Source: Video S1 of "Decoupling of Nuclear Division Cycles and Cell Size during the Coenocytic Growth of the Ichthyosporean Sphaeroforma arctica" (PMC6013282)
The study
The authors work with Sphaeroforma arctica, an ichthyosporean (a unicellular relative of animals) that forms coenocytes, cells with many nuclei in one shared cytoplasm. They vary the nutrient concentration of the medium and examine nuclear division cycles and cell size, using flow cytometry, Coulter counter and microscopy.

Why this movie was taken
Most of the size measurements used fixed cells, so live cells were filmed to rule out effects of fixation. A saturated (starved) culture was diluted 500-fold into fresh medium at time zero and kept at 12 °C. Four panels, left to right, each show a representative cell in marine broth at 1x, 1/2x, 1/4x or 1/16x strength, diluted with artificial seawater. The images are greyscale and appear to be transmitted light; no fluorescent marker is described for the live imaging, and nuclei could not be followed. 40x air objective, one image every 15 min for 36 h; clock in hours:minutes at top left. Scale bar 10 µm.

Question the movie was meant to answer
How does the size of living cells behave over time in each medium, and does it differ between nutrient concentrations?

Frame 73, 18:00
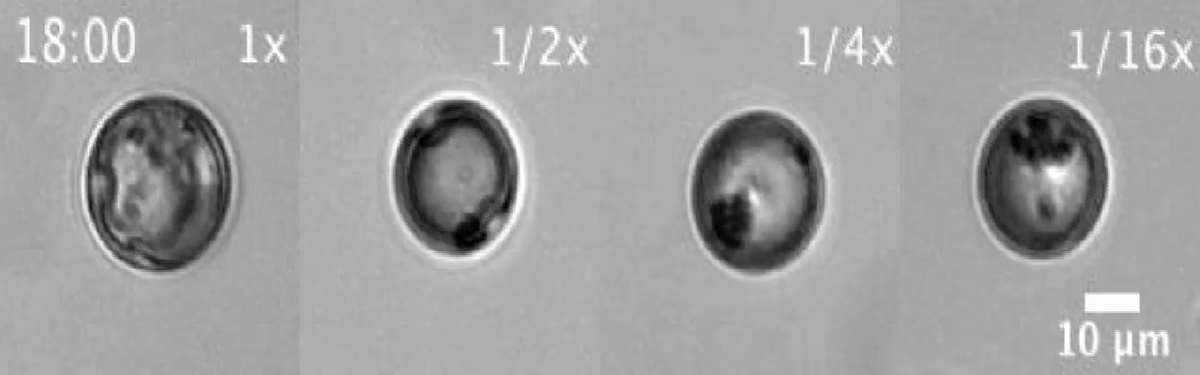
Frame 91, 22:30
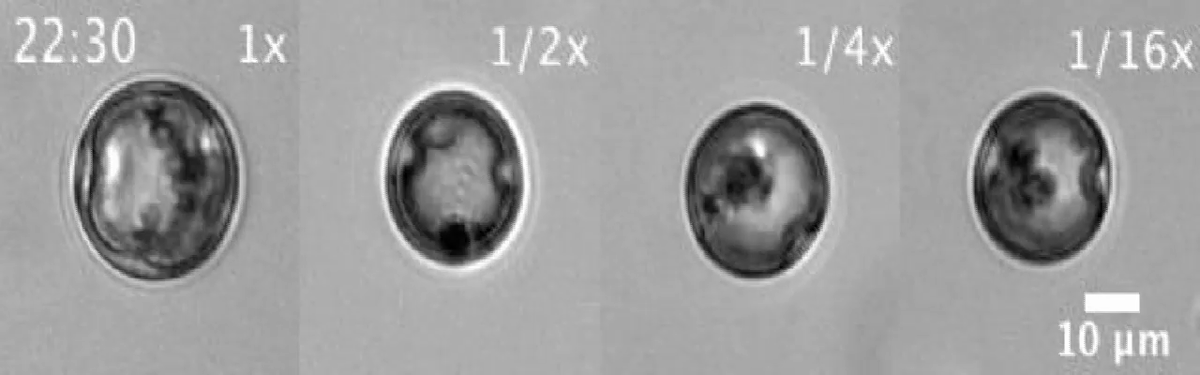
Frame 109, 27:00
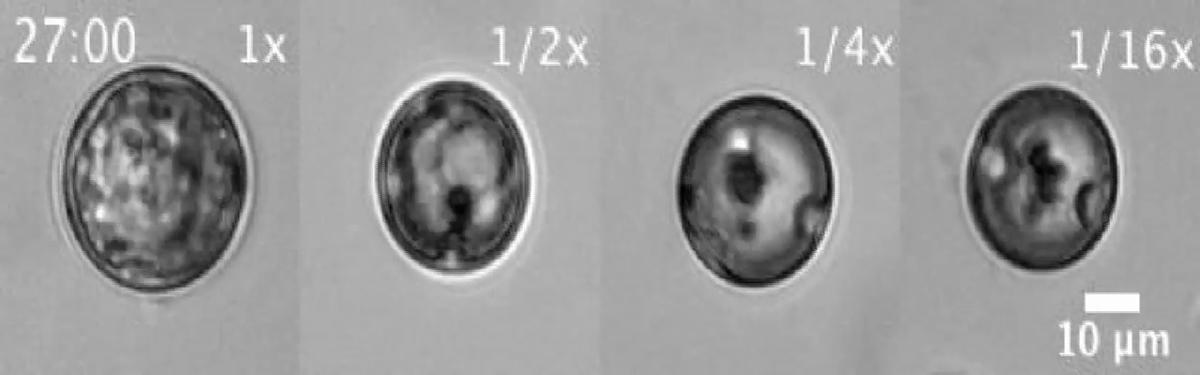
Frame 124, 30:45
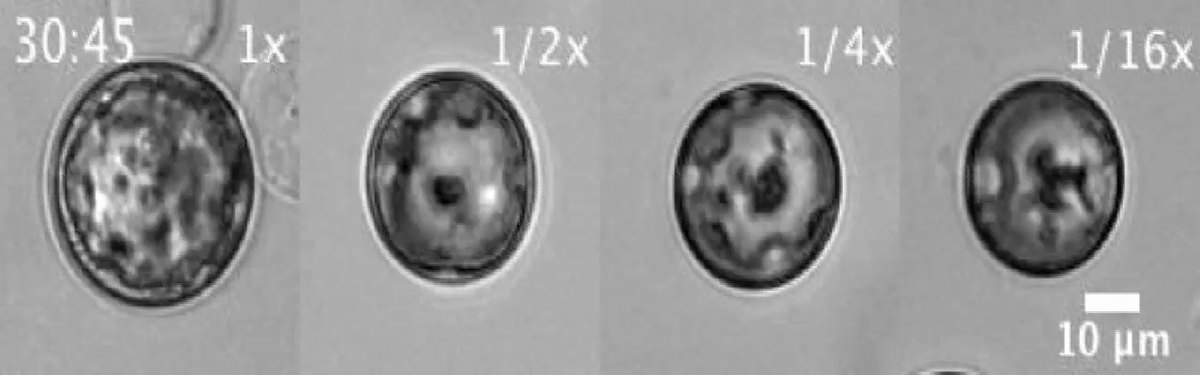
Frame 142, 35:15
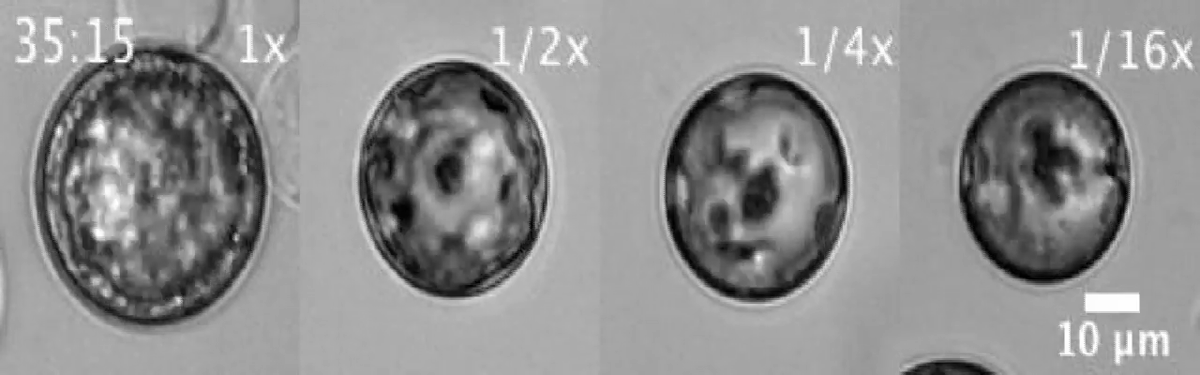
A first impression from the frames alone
Discrete wall-side mounds appear within about 2 h of each other across an eightfold nutrient range, and later become more numerous in two cells. Seen: the smooth pale centre gains rounded wall-side indentations at about 19:30 in 1/2x (left, right and one lobe near the top, with the dark clump at the bottom), 21:00 in 1/16x and 21:45 in 1/4x. A second remodelling follows at about 27:00 in 1/2x and 29:30 in 1/4x (a scalloped ring of mounds), roughly 7.5-8 h later; 1/16x shows no comparable step until about 35:00-36:00. Known: nuclei of this coenocyte lie near the cortex. Inference: mounds could be cytoplasm bulging around separate nuclei or nuclear clusters, so their number and timing might be a label-free trace of nuclear cycles. The near-common first onset would then suit a clock insensitive to food. Small vacuoles or focus changes are serious alternatives, and there is one cell per medium.

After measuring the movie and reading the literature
Bright bodies under the cell wall split apart
In unlabelled film of a single-celled relative of animals, pale bodies under the cell wall were seen to split and move apart in three of four cells; they may be groups of dividing nuclei, but this is untested, there are too few of them to be single nuclei, and they do not appear at a common time in all foods.

The decisive tests are missing: no DNA marker, no vacuole dye, no z-stack, one cell per medium. What follows is what the pixels allow.

Sphaeroforma arctica grows as one cell with many nuclei. In this film, made to measure size, rounded pale-cored mounds lie under the wall in all four cells and last for hours. By eye, bodies split in three of four cells, six events in all. The cleanest is in 1/4x: a single bright spot at 20.25 h becomes two spots 7.8 um apart at 20.50 h and 16.9 um apart at 21.25 h, one of which settles as a wall mound. In 1/16x the two products end on opposite sides of the cell. In two events, 1/2x near 18.75 h and 1/4x near 29.25 h, two visible bodies change together.

Several measurements went against a tidy story. Automatic counts gave no doubling series. An automatic fork test with time-reversed control found 5 forks and 2 merges at the lowest threshold, 2 and 0 at the middle, none at the highest, and missed four of the six events seen by eye. A general change score also peaks where nothing splits. Most important, the bodies are too few: about two in 1/16x from 21 to 35 h, when the paper's nuclei-per-volume values and my diameters predict about 15 to 29 nuclei between 18 and 30 h, and most cells are 8C at 24 h. One nucleus per mound is therefore unlikely unless many are hidden. Clusters of nuclei would fit, but the source describes evenly spread nuclei, so that too is unproven. Dividing vacuoles or cytoplasm remodelling remain live rivals.

The timing part of the original finding fails. Mounds were present in 1/2x from about 12.5-13 h and in 1x from about 13.75 h, so 19:30 is not an onset and the near-coincidence at 19:30-21:45 compares different rounds. It says nothing for or against a food-insensitive clock. Intervals of about 8, 8.75 and 14.25 h in single cells cannot challenge the reported 11-12 h population doubling.

The paper reports none of this; it uses the film for size and says nuclear cycles could not be followed live. Figures 1 to 4 and S3 were viewed. The nearest work opened, PMC13710129, already shows synchronous division and even cortical spacing of nuclei in this species. What is left is a modest observation: transmitted light shows a few cortical bodies splitting during early growth, identity unknown. A live DNA dye with transmitted-light stacks would decide it.

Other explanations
Vacuoles or clear pockets dividing or parting (about 30%): for, pale contents and too few bodies for nuclei; against, rapid movement apart to near-opposite sites and joint change in 2 events; the authors report no large vacuoles in most cells, which was not checked in these cells. Cytoplasm or cortex remodelling, including release and movement of the dark clump (about 22%): for, clump movement coincides with 1/2x 26.75-27.25 h and 1/16x about 20.75 h, and unmatched change-score peaks exist; against, mounds stay after the clump leaves. Focus, lensing or rotation (about 8%): for, bright spots in transmitted light depend on focus and no z-stack exists, and the automatic time-asymmetry is weak; against, continuous outlines, small centroid shifts, no shared jump at these times across panels.

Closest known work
Nearest: PMC13710129 (passages opened): in S. arctica nuclei divide synchronously and space evenly at the cortex, placed by microtubules; nuclei seen live as FM4-64-excluded areas at cellularization. Same organism and cortical position; differs by dye and stage. Left as new: only that transmitted-light film of early growth shows a few cortical bodies splitting, identity unknown.
PMC6013282 (source, opened): 11-12 h DNA doubling in all media by cytometry.
PMC6855841 (passages opened): cortical nuclei and live 'flip' at cellularization.
PMC8963540 (passages opened): 9-10 h doubling at 17 C by DNA content.
PMC11153136 (passages opened): mitosis and MTOC structure.
PMC12356907 (abstract only): nuclei less dense than cytoplasm.
The N/C-ratio cellularization study cited by PMC13710129 was not found in the open collection and is unchecked.

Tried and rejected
Missing decisive tests that cannot be run here: DNA or nuclear-envelope marker, vacuole dye, z-stack, more cells per medium. Run and weak or negative: ring-peak counting, change score as a cycle detector, fork-v-merge time-reversal test (5 v 2, 2 v 0, 0 v 0 by threshold), body number against expected nuclei (too few), pair tracking in 1/16x and in 1/2x after 32 h (too many bright features), core width (rough range). Rejected: common first onset across eightfold food range.

